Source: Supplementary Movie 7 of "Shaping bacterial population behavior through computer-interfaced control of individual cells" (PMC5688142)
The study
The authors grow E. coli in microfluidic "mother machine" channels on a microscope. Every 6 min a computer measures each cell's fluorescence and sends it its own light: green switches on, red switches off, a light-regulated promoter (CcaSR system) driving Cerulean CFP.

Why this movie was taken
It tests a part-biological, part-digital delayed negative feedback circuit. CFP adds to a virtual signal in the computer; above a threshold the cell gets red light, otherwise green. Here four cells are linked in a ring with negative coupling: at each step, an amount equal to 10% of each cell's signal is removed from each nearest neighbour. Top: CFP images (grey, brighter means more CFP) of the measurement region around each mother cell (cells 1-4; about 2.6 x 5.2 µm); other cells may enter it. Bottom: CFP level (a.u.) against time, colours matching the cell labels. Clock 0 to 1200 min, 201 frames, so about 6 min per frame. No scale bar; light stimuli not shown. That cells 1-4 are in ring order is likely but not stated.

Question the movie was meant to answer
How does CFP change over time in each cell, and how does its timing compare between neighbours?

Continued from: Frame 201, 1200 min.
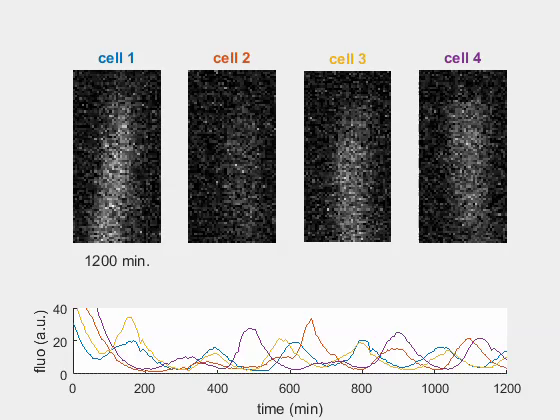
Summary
Each E. coli mother cell forms the living half of a delayed negative feedback loop. Green light activates CcaSR and CFP synthesis. CFP feeds a virtual signal that eventually calls for red light, and growth then dilutes the CFP while the signal drains. Neighbours subtract from each other's signals, which should favour alternation.

All four cells first diluted a large CFP load (0–60 min). Cells 1 and 3 restarted near 80 min and peaked around 155–170 min, while 2 and 4 sank to their floors. Timing was then irregular: cells 1 and 3 peaked together near 395 min, cell 4 pulsed near 310–335 and 490–500 min, and cell 2 stayed weak until a strong pulse at 660 min. From about 800 min the cells settled into loose opposed pairs: 1 and 3 peaked near 800, 2 and 4 near 900, 1 and 3 near 1010–1040, and 2 and 4 near 1095–1130, with 1 and 3 rising again at 1200 min. The cells kept growing and dividing throughout.

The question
CFP rises and falls repeatedly in every cell, with late cycles of roughly 200–245 min and variable peak heights. If the ring follows cell number, neighbours end up roughly half a cycle apart (late peaks alternate after about 65–140 min), while non-neighbours 1–3 and 2–4 pulse together, late on within about 30 min. The 180 min frame shows early opposition, 648 min the irregular middle period, and the full traces at 1200 min the later alternation.

The movie answers the timing question clearly for these four cells. Alone it only partly shows that coupling is the cause, because unequal starting loads shaped the first cycles and there is no light record or virtual-signal trace. The study's other movies strengthen the case. In the last 400 min here, rates of change are strongly opposed between neighbours (mean correlation near –0.8) and shared within pairs (near +0.8). The uncoupled cells of Supplementary Movie 5 drift without a lasting pattern, and the positively coupled cells of Movie 6 pulse together. Uncoupled cells did once split into opposed pairs by chance for several hours, less strongly and in another pairing, so one ring is still a small sample.

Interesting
First, CFP usually halves in 30–40 min after a pulse, close to the roughly 39 min between clear divisions, and division causes no abrupt drop. Growth therefore probably sets most of the clearing rate and part of the period, perhaps with some photobleaching in the fastest decays. I am fairly confident. Slowing growth, or tagging CFP for degradation, should shift the decay and the cycle length.

Second, pulse height varies widely within one cell: cell 4 peaked near 10, then 28, then managed only about 7 before reaching 25. Uncoupled cells also vary in pulse height, so coupling need not be the source. The virtual signal may carry memory of large pulses, or promoter responsiveness may drift. I am unsure which. Logging the virtual signals, and replaying one fixed light sequence to many cells, would separate them.

Third, cells 1 and 3 slipped about 30 min apart near 510–545 min, realigned by about 800 min, and later swapped leader. Shared neighbours may synchronise them indirectly, but chance is possible, so my confidence is moderate. Cutting or rewiring the software links mid-run, across many rings, would test this.

